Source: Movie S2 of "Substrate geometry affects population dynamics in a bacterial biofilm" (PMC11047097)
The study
The authors grow Escherichia coli 83972 biofilms in microwells with flat or sine-shaped bottoms, and ask whether bottom shape matters for how genetic variants fare. Wells are 100 × 100 × 7 µm; their open side faces a channel carrying flowing medium.

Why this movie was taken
It belongs to the selection experiment. Wells were seeded with a 1:10 mix of a rifampicin-resistant strain (mKate, shown magenta) and a rifampicin-sensitive strain (GFP, shown green). Medium was LB for about 40 h, then LB + 2 µg/mL rifampicin for about 50 h, then 3.5 µg/mL (just below the sensitive strain's MIC), then LB again; the header gives medium and time. Widefield fluorescence, 25 °C. Four wells, left to right (numbered 2, 13, 25, 70): flat, then corrugations of period and amplitude 10 and 1.7, 20 and 5.1, 50 and 8.7 µm (matched by caption order and visible shape). The clock runs from 0 to 7 days 17 h, about 1 h per frame. No scale bar.

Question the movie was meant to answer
How are the two strains distributed in each well over time and across medium changes, and does this depend on bottom shape?

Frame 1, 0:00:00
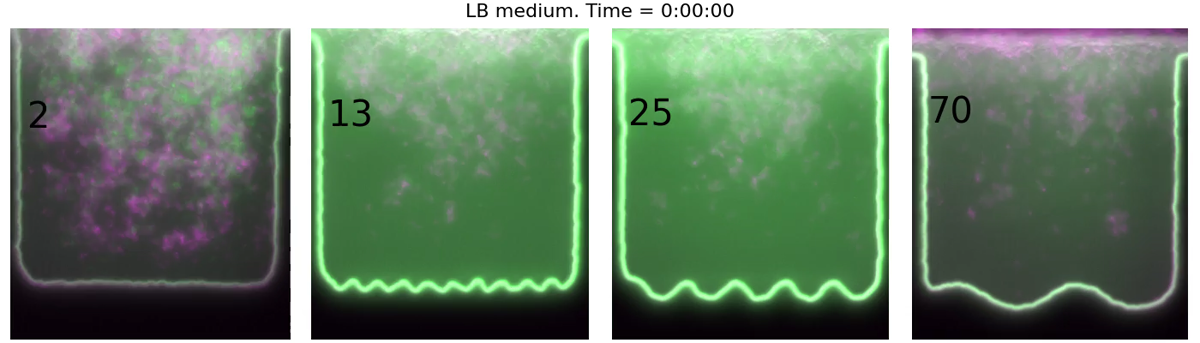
Each microwell is a small dead-end habitat for E. coli. LB diffuses in from the flowing channel, and cells nearest the mouth consume it first, so a packed well would be expected to develop a nutrient gradient, with slower growth at depth. Dividing cells push one another toward the mouth, where flow carries off the excess; lineages anchored deep or in sheltered pockets may therefore persist longest. Rifampicin blocks bacterial RNA polymerase, so it should slow the GFP-labelled sensitive strain more than the mKate-labelled resistant one, which starts as the minority. The experiment asks whether corrugations change how the strains are arranged and which survives selection.

At time zero, in drug-free LB, the populations are still loose and patchy. Cells form clumps that are densest near the mouth and thin out with depth, leaving the bottoms largely uncolonized, corrugated troughs included. In the flat well, mKate clusters reach deepest while GFP patches lie nearer the mouth; the two already interleave, probably an accident of seeding. Well 70 holds only scattered mKate clumps, with more mKate signal just outside its mouth. The even GFP-channel glow in wells 13 and 25 is probably background from medium or display scaling, so brightness cannot yet give strain ratios.

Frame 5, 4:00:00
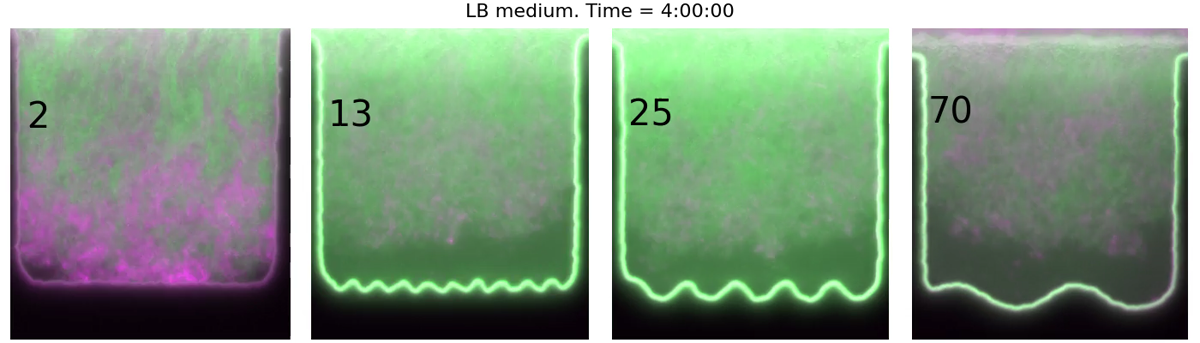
In drug-free LB, both strains are multiplying freely, and the scattered clumps merge into continuous mats. Over the first two hours in the flat well, the deep mKate clumps stay in place and thicken while the gaps nearer the mouth fill. Then the packed mass moves inward: one GFP patch shifts deeper and stretches along the well's long axis, so division behind the front is probably pushing cells into the empty space. For now, then, part of the expansion runs toward the bottom as well as out of the mouth.

By four hours the flat well is nearly full, with a mKate-rich layer at the floor. Without drug, this probably reflects a founder advantage: mKate clumps already lay deepest and were carried ahead of the front. In the corrugated wells the fronts stop short of the bottoms, with the troughs still empty. They began sparser, particularly at depth, so the lag cannot yet be credited to bottom shape.

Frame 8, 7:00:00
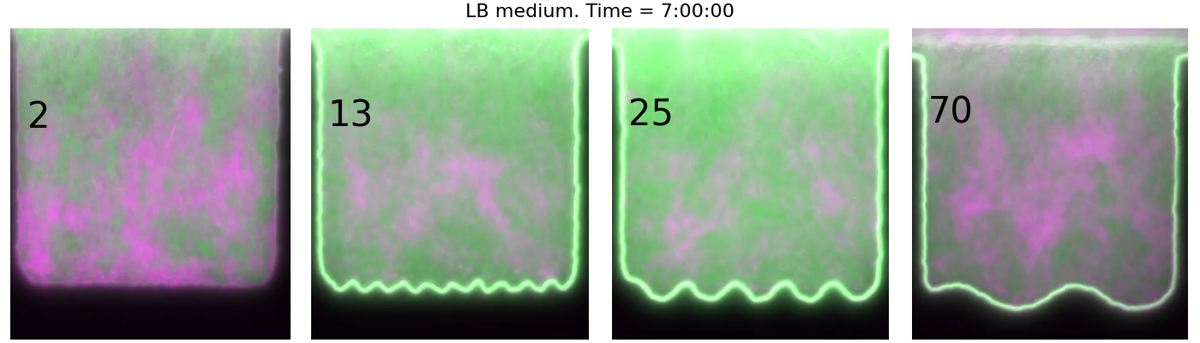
Once the wells are full, growth can only push outward. In the corrugated wells the fronts close the last gap within the first hour, and the leading mKate clumps in well 70 appear to be carried down with the mass, fitting collective pushing by dividing cells. The troughs fill soon after, so the earlier lag looks more like sparse seeding than a barrier set by bottom shape.

With the floor now blocking inward movement, mKate streaks in the flat well lengthen toward the mouth, while GFP patches persist near the floor.

From six to seven hours the corrugated wells' domains hold their outlines while mKate brightens, most clearly in well 70, where a wedge narrows toward a trough. Related cells are probably staying together as packing limits mixing. The brightening need not mean mKate cells are winning: local division, mKate maturation, or less dilution of the protein in slowing cells could each contribute.

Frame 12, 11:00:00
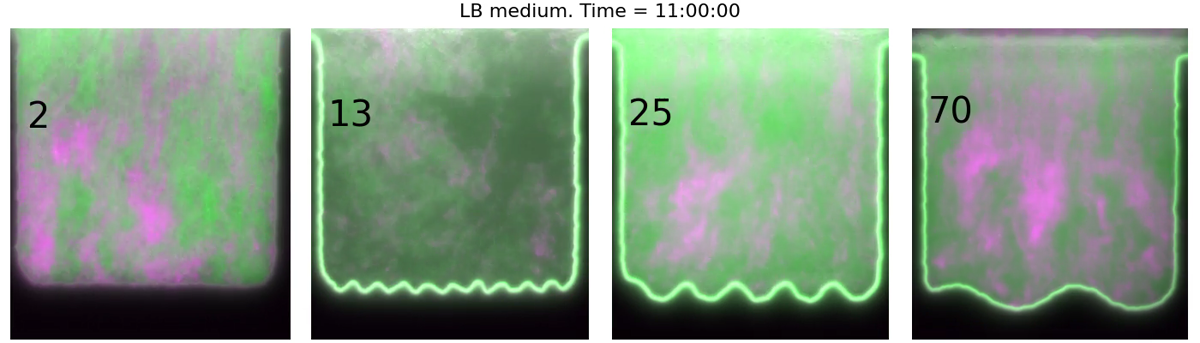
Well 13 loses much of its packed population, abruptly and without drug. Until nine hours its mKate domains keep brightening and stretching toward the mouth. By ten hours these streaks are gone, leaving clumps around a featureless, dim gap. By eleven the clump by the side wall has mostly disappeared and the gap reaches further toward the mouth, while a thinner mixed population remains at depth. Loss within an hour fits detachment of a poorly anchored mass, perhaps from growth pressure or a flow disturbance, better than gradual death. One well cannot tie it to bottom shape. The gap's residual GFP-channel glow supports a background contribution, though the packed mat was brighter.

The other wells stay full, and their domains lengthen along the well axis, most clearly the wedge in well 70, consistent with growth toward the mouth. In the flat well, the mKate floor layer thins gradually into patches, so its early founder advantage looks less secure. The sudden prominence of GFP at eight hours is mostly display scaling, because the strain pattern and mKate signal change little in that hour.

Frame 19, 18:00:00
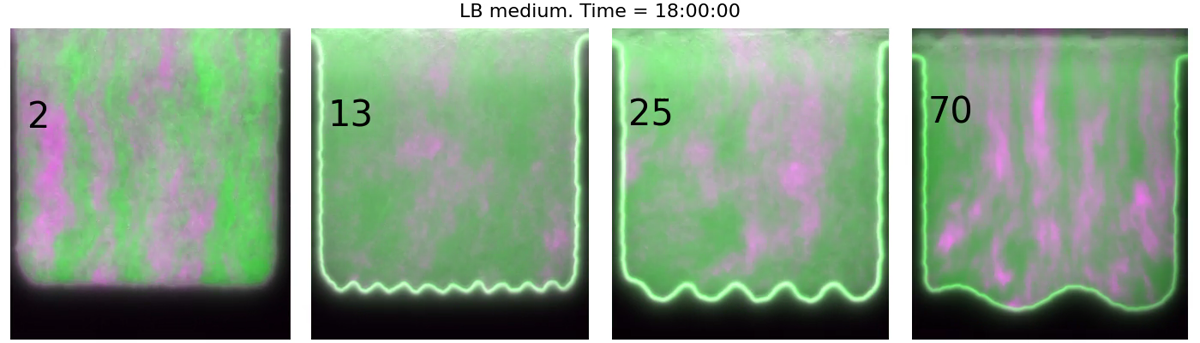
Well 13 rebuilds its biofilm from cells that survived the collapse. Mixed residual cells spread into the gap by about 13 hours, and the mat then thickens, with mKate patches reappearing by 16 hours. A mKate clump deep beside the side wall stays put, probably anchored. Once the well is packed, another clump moves toward the mouth by roughly a tenth of the well width per hour, so growth is again exporting cells.

Well 25 is disrupted at 14 hours: gaps open at depth and along one side, then refill by 16 hours with the strains rearranged. This is probably partial detachment too. Its separate timing favours local instability over a shared flow disturbance.

The flat well and well 70 stay packed, and their domains become lanes. In the flat well, a central mKate domain is carried out while cells nearer the floor replace it. Well 70's wedge stretches into a thin streak, while mKate clumps persist in its deep corners, suggesting that deep cells supply the lanes.

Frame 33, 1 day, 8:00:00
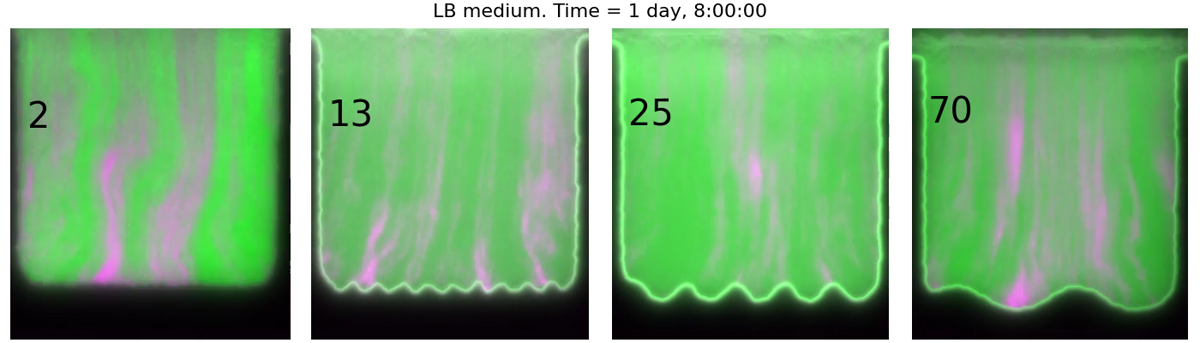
Cells at the floor are now taking over the wells, still without drug: lineages rooted there feed continuous lanes, while those without a root are pushed out. In the flat well, the mKate domain beside one wall is displaced toward the mouth and largely replaced by GFP cells, while a small floor clump grows into a wavy mKate lane. The bends suggest buckling under growth pressure. Well 25's mKate lane loses its base after about a day, and its remaining clump rides to mid-depth with GFP cells filling in behind.

Well 13 regains mKate lanes from a few floor roots. In well 70, a stretching clump speeds up from about 3 to 12 µm per hour as it moves from near the floor to mid-depth. Speed rising roughly with height above the floor is what division all along the lane would produce, with a doubling time of very roughly 4 to 5 h. The trough-bottom clump stays and brightens, perhaps because slow-growing deep cells dilute mKate less. One corner clump is flushed out, so corners are less secure than I suggested. Flat and corrugated floors both hold roots, so shape is not yet decisive.

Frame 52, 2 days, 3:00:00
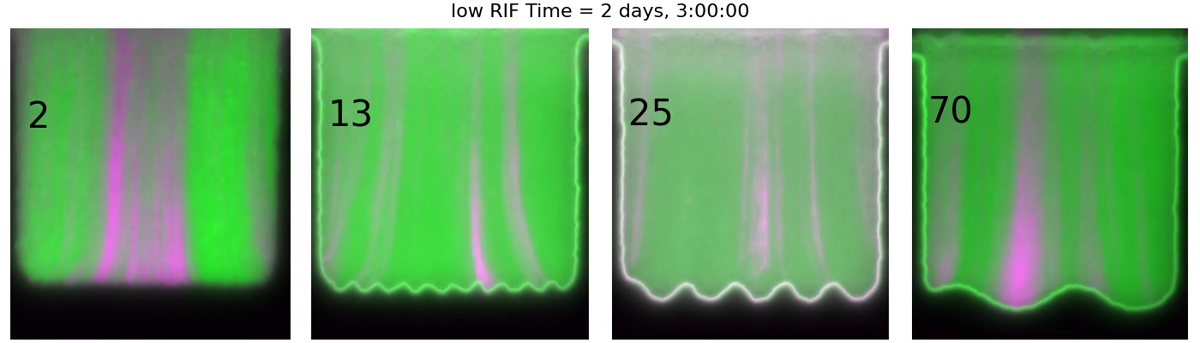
Growth toward the mouth combs the biofilm into straight lanes, mostly before rifampicin arrives. In the flat well, the buckled mKate lane pulls straight within about six hours, in plain LB, and sharp borders with GFP sectors follow. Well 70's mid-depth clump is flushed out by 11:00 on day 1, while its trough clump extends into a broad lane toward the mouth. That output weakens my suggestion that these cells were bright because they grew slowly.

Low rifampicin begins at 19:00 on day 1. Afterwards the trough lane in well 70 keeps widening, as faster mKate growth would predict, but its expansion began without drug. Well 13 loses mKate from one side root, and well 25's newly rooted lane dims as another near the centre strengthens. GFP cells still hold broad floor territory in every well, so over the first eight hours of this sub-MIC dose, root position still probably governs more than resistance. Well 25's overall paling, shared by its walls, probably reflects display scaling.

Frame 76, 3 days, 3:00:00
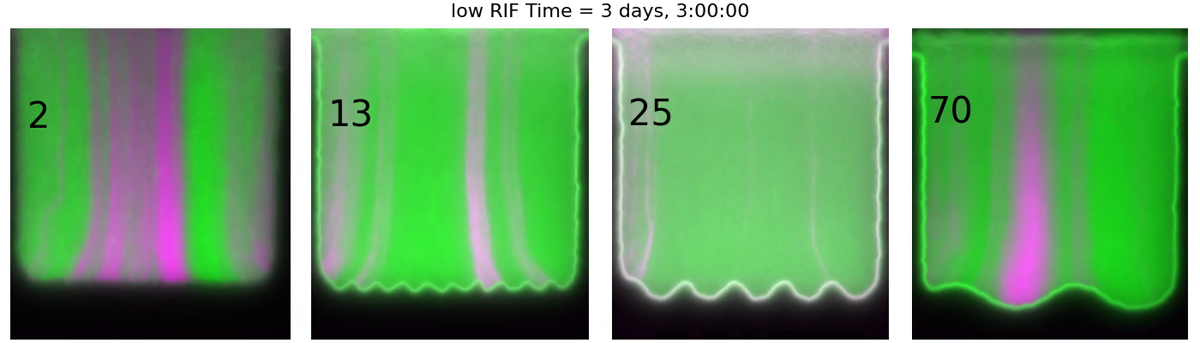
A day of low rifampicin brings no general sweep by the resistant strain; floor roots still decide which lineages persist. In the flat well, the mKate-rich sector spreads sideways at the floor into GFP territory, bending its outer lanes there, as expected if gains at the root reach the mouth later. mKate also strengthens beside the main GFP sector, which narrows on its other flank. This fits a modest resistance advantage, but drift among a few roots could do the same.

In well 13, the strongest mKate lane extends to the mouth within about four hours, then broadens. Well 70's trough lane stays rooted and widens slightly at mid-depth, while a side lane brightens and then fades.

Well 25's central mKate lane largely disappears within four hours, leaving faint threads, so its earlier strengthening was temporary; a new mKate lane later appears along the side wall. Resistant cells can therefore still lose ground under this dose. Floor shape shows no consistent effect yet.

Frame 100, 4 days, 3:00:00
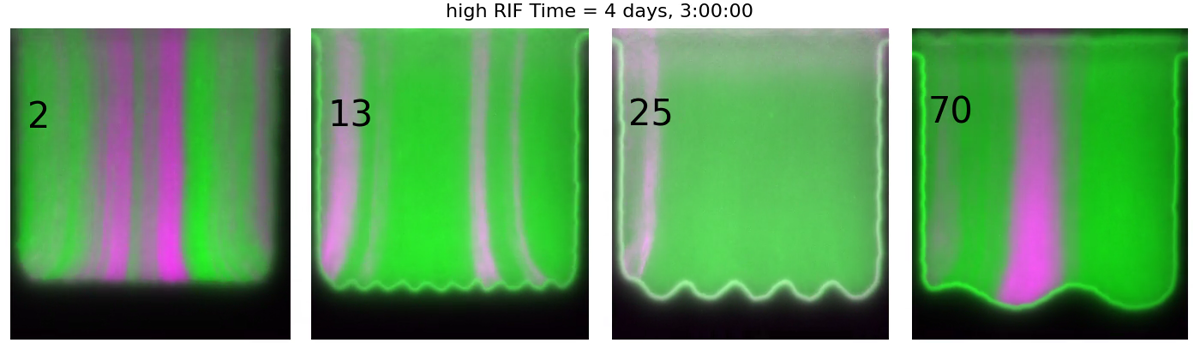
MKate lineages already rooted at the floor send more cells to the mouth in the three corrugated wells, mostly before the rifampicin step, although only well 70's root clearly widens at the floor. In well 13, a side-wall root strengthens from about 07:00 on day 3, and its output climbs until a broad lane reaches the mouth. Well 25's last central threads disappear by about 15:00, while a clump at the side-wall base gives rise to a solid lane. Well 70's trough lane changes from a taper to a nearly parallel-sided column, as expected when a wider root feeds the mouth later.

The flat well goes the other way: the mKate-rich sector splits into two straight lanes with GFP cells between and beside them. A corner mKate root twice sends a clump mouthward, but its output thins to a faint lane along the wall. The earlier sideways gain was therefore not lasting, weakening it as evidence of a resistance advantage.

The higher dose begins at 21:00. GFP cells still hold much of every floor, with no abrupt sweep, so six hours of stronger selection have not overridden root position. One flat well cannot establish a shape effect.

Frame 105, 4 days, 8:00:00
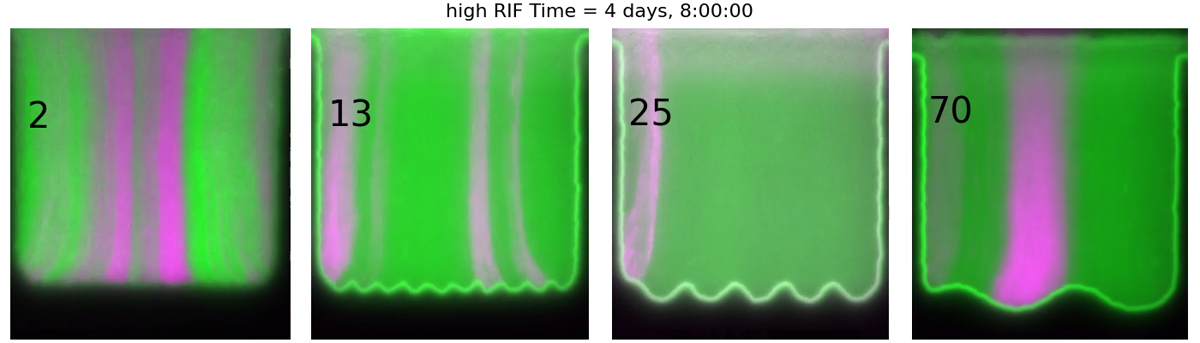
Floor-rooted lineages keep their positions through the first several hours of high rifampicin, with no sweep by the resistant strain. GFP cells still fill most of the corrugated wells, and well 13's main lanes stay rooted. Well 70's mKate column stays based in its trough but broadens along its whole length, most near the mouth, from about 18 to 25 µm. The outlet would respond first if GFP cells are already exporting fewer cells.

GFP cells dim relative to their wall outlines in all four wells, most clearly in well 70, which argues against display scaling alone. The dimming set in about five hours after the medium switch, following many hours of steady signal, so gradual bleaching fits poorly. Rifampicin blocking transcription, and so new GFP synthesis, is the likelier cause, but dimming does not mean cell death.

Lane texture also changes. Well 25's side-wall mKate lane widens at its base and becomes wavy, with a paler core, and the flat well's outer GFP sectors break into fine, curved streaks. Both suggest local buckling or rearrangement, perhaps because growth and outflow are less evenly matched under drug.

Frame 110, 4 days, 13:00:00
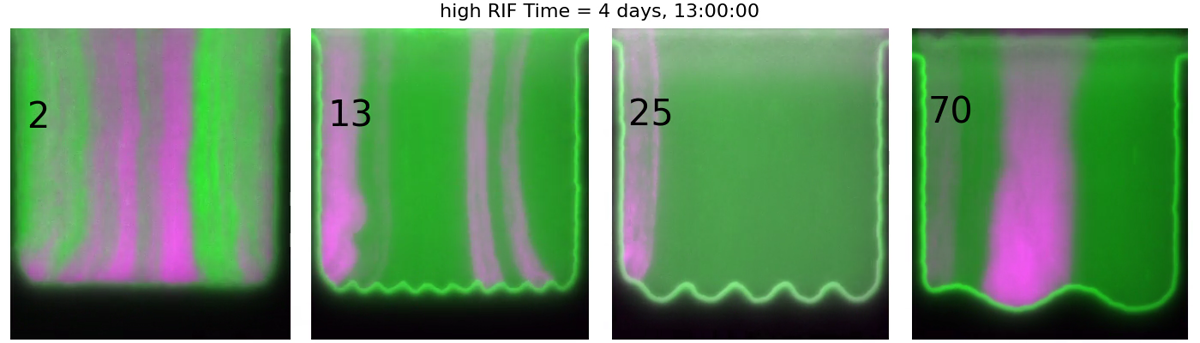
Resistant cells now push sideways at depth, the first floor expansion under high rifampicin shared by several wells. In well 13, the base of the side-wall mKate lane swells from about 11:00 into a lobed bulge that presses into the GFP sector, and the far lane bows and strengthens near its root. Well 70's trough column widens most in its deep half, with the shoulder advancing toward the mouth. In the flat well, mKate spreads along the floor at both corners, beneath GFP streaks, and its floor share rises from about half to four-fifths in five hours. Well 25's side-wall lane stays rooted but gains little.

When neighbouring lineages grow equally, outflow keeps lanes straight. Bulging bases fit resistant cells outgrowing sensitive neighbours slowed by rifampicin, although local buckling could contribute. The bulges start near the roots, so they should reach the mouth later, although well 70's column had already begun widening at its mouth end.

GFP keeps dimming in all four wells, as expected for a shared drug effect on GFP synthesis or growth. GFP cells still hold much of each corrugated floor, and the flat well shares the response, so shape is not yet decisive.

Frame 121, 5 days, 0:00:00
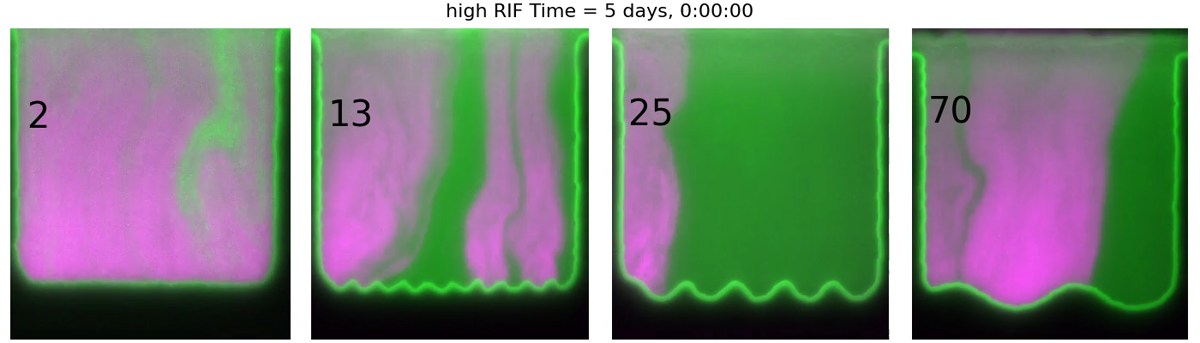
Resistant cells now clearly outgrow their neighbours, and in the flat well they take the floor itself. There, mKate cells spread from the corners and lane bases beneath the GFP streaks and line almost the whole floor by about 19:00. The main GFP sector is undercut by about 21:00, leaving a hooked remnant displaced mouthward, and the lifted streaks are carried out by about 22:00. Rootless GFP cells cannot replenish their lane, so export can remove them without killing.

The corrugated wells change more slowly. Well 13's side-wall bulge becomes a broad sector reaching the mouth, as the earlier swelling predicted, and its far lanes swell until the GFP between them is a thread. Well 70's column fans out and buckles a thin GFP strand. Its floor share rises from about a third to two-thirds, and its edge passes the crest by roughly 8 µm, so a crest is not a firm barrier, although GFP cells still hold most of the next trough. Well 25's mKate finally widens, yet GFP keeps most of its troughs.

The surviving roots hint weakly that corrugations slow lateral takeover. However, before the expansion mKate cells held about two-fifths of the flat floor, against roughly a tenth to a quarter of the corrugated floors, which could also explain the flat well's speed.

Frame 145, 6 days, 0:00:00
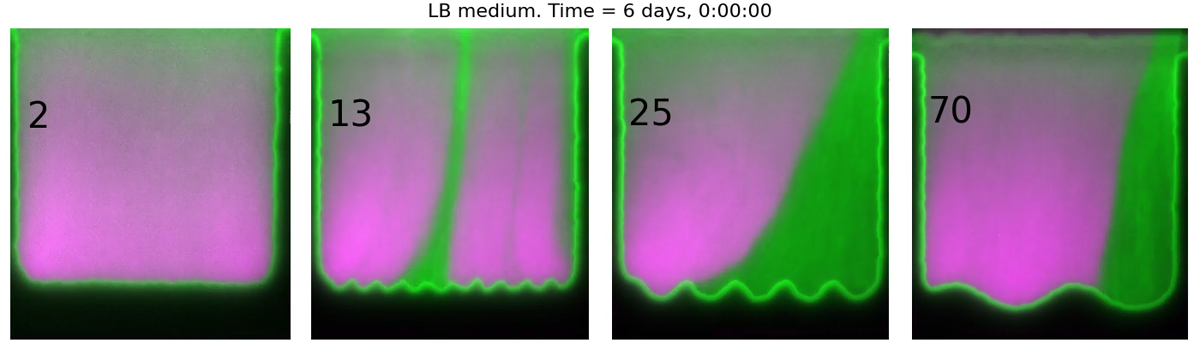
Rifampicin selection nearly finishes in the flat well but leaves rooted GFP lineages in every corrugated one. The flat well's undercut GFP remnant is flushed out within about eight hours, leaving no visible GFP sector. In well 25, the side-wall mKate lane folds into lobes by 04:00, as expected if growth outpaces outflow, then swells to roughly half the well. By 12:00 it fills nearly nine-tenths of the mouth but is rooted only in the trough beside the side wall, overhanging GFP cells in the next. The slanted border fits slowed GFP cells exporting little, so resistant cells claim the outlet before the floor.

Well 13's GFP sector narrows to about two troughs while its side-wall GFP patch is largely squeezed out, and well 70 loses its thin GFP strand. The floor borders then stall with drug still present: well 70's advances about 4 µm further by 09:00 and stops partway down the next trough's slope, and well 25's stops near the first crest. This strengthens the sheltering hint, though unequal mKate roots remain a confounder.

LB returns at 18:00. By midnight the surviving GFP sectors brighten and well 25's border straightens, suggesting live cells resuming GFP synthesis and probably growth. The five-hour delay resembles the lag before dimming under drug. Recovery supports a reversible drug effect over bleaching or death.

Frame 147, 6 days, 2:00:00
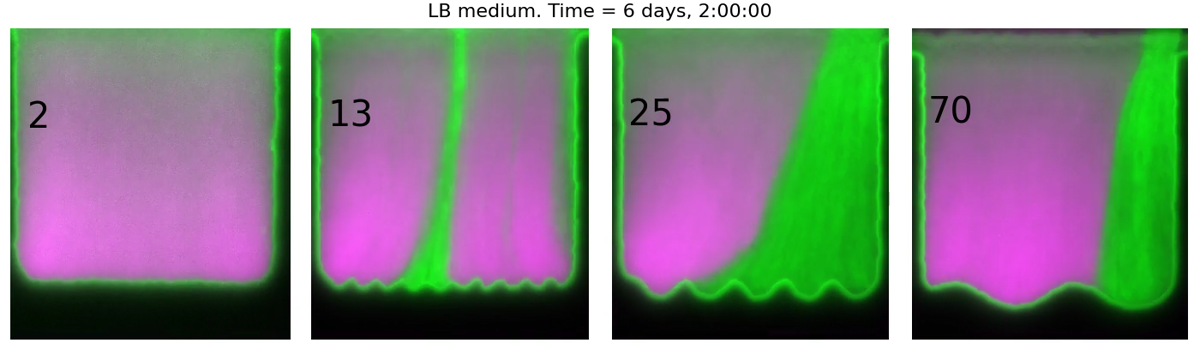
The surviving sensitive cells are growing out again now that rifampicin is gone, and they reclaim the outlet before any floor. In well 25 the GFP sector more than doubles its share of the mouth in two hours, from about 8 to 19%, swinging its border toward the mKate side while the floor end barely moves. Well 70's GFP sector also widens near the mouth, and well 13's thin lane brightens but widens little. Renewed GFP-cell output probably straightens the lanes by restoring the balance of outflow, reversing the slant made under drug.

In wells 25 and 70, GFP brightens first near the mouth and then deeper, while the wall outlines change little, so display scaling is unlikely. Well 13's narrow lane does not share this order clearly, since its base brightens about as early. Small molecules should cross 100 µm within minutes, so drug washout alone fits the order poorly. Richer nutrients, or oxygen for GFP maturation, could speed recovery near the mouth.

The flat well stays mKate-filled: with no visible GFP root, drug removal has restored no sector there.

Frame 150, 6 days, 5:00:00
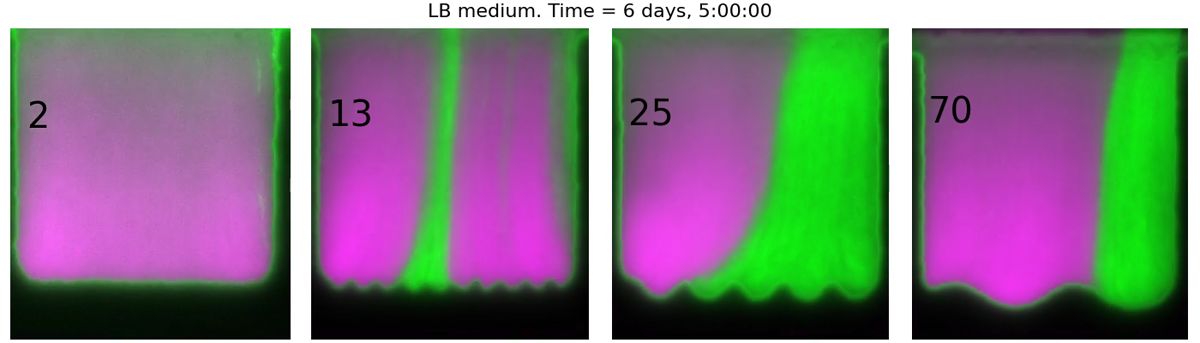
The GFP-labelled survivors recover through the full depth of their sectors and push the mKate cells back at the outlet, while floor ownership barely changes. In well 25 the GFP share of the mouth rises from roughly a fifth to a third in three hours, and the straight, slanted border becomes steep except for a bend near the floor. Well 70's sector also widens toward the mouth, while well 13's lane stays narrow. In each, GFP cells still hold a larger share of the floor than of the outlet, so their output is probably still catching up, or lags behind their growth.

In wells 25 and 70, deep GFP cells, the dimmest three hours ago, now nearly match those by the mouth; well 25's deep side-wall region recovers late. This completes their mouth-to-floor order, fitting delayed growth or GFP synthesis at depth. Wall outlines fade meanwhile, so a simple display gain cannot explain it.

The flat well remains mKate-filled, but GFP-bright flecks appear along one side wall, including one near the floor corner. A few sensitive cells probably survived there without holding a sector.

